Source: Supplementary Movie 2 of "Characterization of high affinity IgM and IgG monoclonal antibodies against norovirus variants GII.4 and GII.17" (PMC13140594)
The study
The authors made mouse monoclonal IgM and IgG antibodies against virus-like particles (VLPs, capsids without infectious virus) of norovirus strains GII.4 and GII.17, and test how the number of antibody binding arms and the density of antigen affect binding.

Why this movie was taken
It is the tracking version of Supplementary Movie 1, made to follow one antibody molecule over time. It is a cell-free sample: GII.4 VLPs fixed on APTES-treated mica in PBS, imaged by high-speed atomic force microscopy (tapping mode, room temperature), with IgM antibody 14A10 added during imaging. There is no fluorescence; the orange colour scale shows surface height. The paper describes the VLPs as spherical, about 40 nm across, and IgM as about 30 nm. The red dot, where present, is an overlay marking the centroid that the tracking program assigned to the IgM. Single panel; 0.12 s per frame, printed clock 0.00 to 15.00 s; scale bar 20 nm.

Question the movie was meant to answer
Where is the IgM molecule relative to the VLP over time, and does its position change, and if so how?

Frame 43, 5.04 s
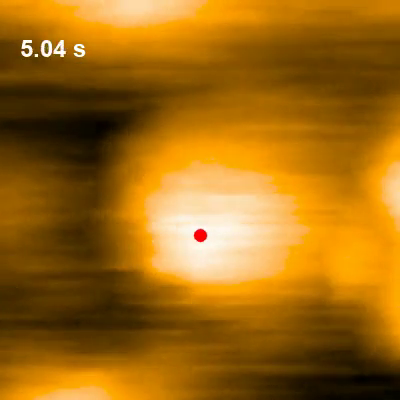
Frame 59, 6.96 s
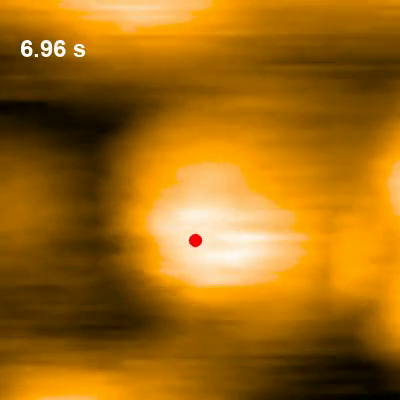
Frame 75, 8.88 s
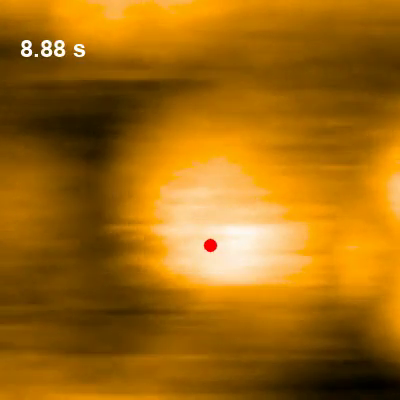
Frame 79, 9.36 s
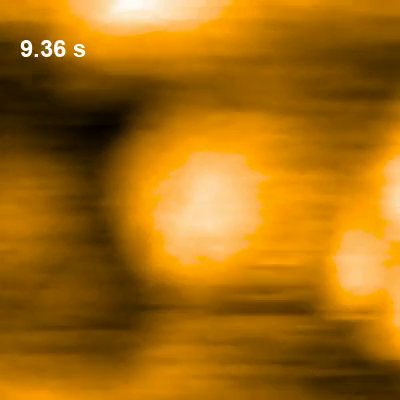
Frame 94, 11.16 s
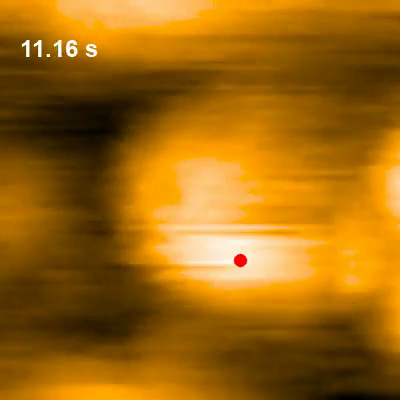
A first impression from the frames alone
The long hold has a footprint too large for the final patch: possibly two IgMs or a different binding pose. From the notes' measurements: the added area is mostly about 900-1,250 nm2 in the long hold but 600-700 nm2 in the final hold. A 30 nm disc is about 707 nm2, so the final patch fits one IgM and the long hold is about 1.5-1.8 times larger. The footprint falls to 870, 580, 380 and then near 0 nm2 at 9.00-9.36 s. At 12.00 s raised material lies at both the lower edge and the upper shoulder in one scan, and at 10.92 s it lies in two places. Inference: two antibodies may sometimes share this capsid, so the single dot would average or switch between them. Tip broadening of a taller, moving single IgM is the main alternative.

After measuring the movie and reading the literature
Oversized antibody patch does not require two antibodies
On one virus shell, the raised antibody patch is more than twice as large during a long stay as in its final resting place, but a blunt probe and a change of position on a round particle can produce most of that with one antibody, so the size does not show that there were two.

The number of antibodies cannot be counted from this recording: it shows one capsid, has no independent repeat, and the tip shape is unknown. What can be tested is whether the patch is too big for one IgM.

The size change is real. Movie 1 is the same recording with a height bar, so I rebuilt heights for all 126 frames. The patch adds 909 nm2 in the long hold (46 frames) and 381 nm2 once settled on the upper right shoulder (18 frames), with no overlap. Volume falls from 4,274 to 1,380 nm3.

The step from size to two antibodies is not supported. A 30 nm disc is the wrong yardstick because imaging broadens everything: the bare capsid curves as if its radius were 28-31 nm. In a simulation with a 2-3 nm tip, one IgM gives 832-937 nm2 on the lower flank and 278-491 nm2 on the crowded right shoulder. Two IgMs side by side should show two peaks on many scan lines; 0 of 46 hold frames does so strongly. Separate patches occur in 3 of 126 frames and share no scan line, which one hopping molecule would allow. In the first frame at the final site the patch is hold-sized, then shrinks as it moves outward.

Several results go the other way. Only 1 of 25 final-site frames is hold-sized. At equal distance from the capsid centre, 0 of 11 non-hold frames (13-16 nm) reaches the hold's median volume, and inside the hold volume barely changes with distance. Position is therefore not the whole story; a flatter pose after landing may contribute. No single tip setting fits size, width, peak height and the bare capsid together. Two thin IgMs under a 1 nm tip with feedback lag match the hold's size. A shallow notch appears in 34 of 46 hold frames, though it shifts with alignment.

The authors state there is typically one IgM per particle and circle the hold as one molecule, yet their ELISA sketch draws two on one particle. They plot no footprint. Several IgMs on one small particle are already described for hepatitis B particles, and width overestimation by the tip is standard.

I put one IgM with geometry at 65%, one IgM with an added pose change at 20%, and two IgMs at 12%. The cause is inferred; only the size change on this capsid is shown.

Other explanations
One IgM changing pose, flattening or releasing arms after 12.12 s, together with geometry: about 20%. For: the deficit at matched radius; peak added height drops 7.5 to 4.8 nm, more than the model. Against: no arm is resolved; the drop coincides with outward movement. Untested.

Two IgMs in the hold: about 12%. For: with a 1 nm tip, two give 923 nm2, 5,011 nm3, width 41 nm; two thinner IgMs with 1 nm tip and lag give 943 nm2, 4,346 nm3, width 47 nm, close to the hold. Two IgMs then one at 65 deg (3 nm tip) also give the observed ratios (1,183/491 and 6,495/2,271), so the ratio does not discriminate. A weak notch (two runs above 2 nm on one row) is in 34 of 46 hold frames and 0 of 25 final frames. Against: the notch is shallow (median 2.7 and 3.4 nm with 1.4 nm between), varies from 17 to 44 of 46 with a 3-pixel reference shift, and a 1 nm-tip one-IgM model makes it too; 0 of 46 frames shows strong double peaks; the one hold departure has no half-value plateau (n = 1); 3 nm or blunter tips overshoot unless the IgMs are thin.

One hopping IgM v two IgMs in frames 3, 92 and 101: the patches never share a row, which allows a hop within a scan but does not exclude two molecules. Slow-scan direction is unknown.

Display autoscale: excluded. Row offset: background falls 0.5-0.7 nm in the hold, which would shrink it. Tip dragging: possible, untested.

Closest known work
PMC13140594 (source, opened): same recording; typically one IgM per VLP and steric blocking; no footprint over time.
PMC13648718 (opened, passages; 2026 preprint): nearest on number. Cryo-ET of serum IgM on hepatitis B subviral particles, one to four IgMs per particle. Same: several IgMs can share one small particle. Differs: static, other antigen, no AFM.
PMC7641199 (opened, passages): tip convolution dramatically overestimates widths when tip and object are similar in size. Same principle; cubic nanoparticles, no antibody.
PMC7496922 (opened, passages): the HS-AFM tip can break streptavidin-biotin bonds. Same: tip effects; no IgM or capsid.
Left as new: only the measured size change on this one capsid, with no demonstrated new biology.

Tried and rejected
Display scaling as cause. Choice of bare reference. A second IgM arriving from the neighbour's lobe that dims in the hold: lobe -0.45 nm, same-row left background -0.69 nm, so a row offset. Integer steps in volume: low group near 1,000-2,000 and high group near 4,000-4,500 nm3 are the final and hold sites themselves; other frames spread over 500-4,000. Full explanation by radial position: rejected at matched radius. Feedback-lag model: improves width and radial offset, worsens area and volume. Area ratio as a discriminator: both one-IgM and two-IgM models can give 2.4. Model width and peak remain imperfect in all settings tried.

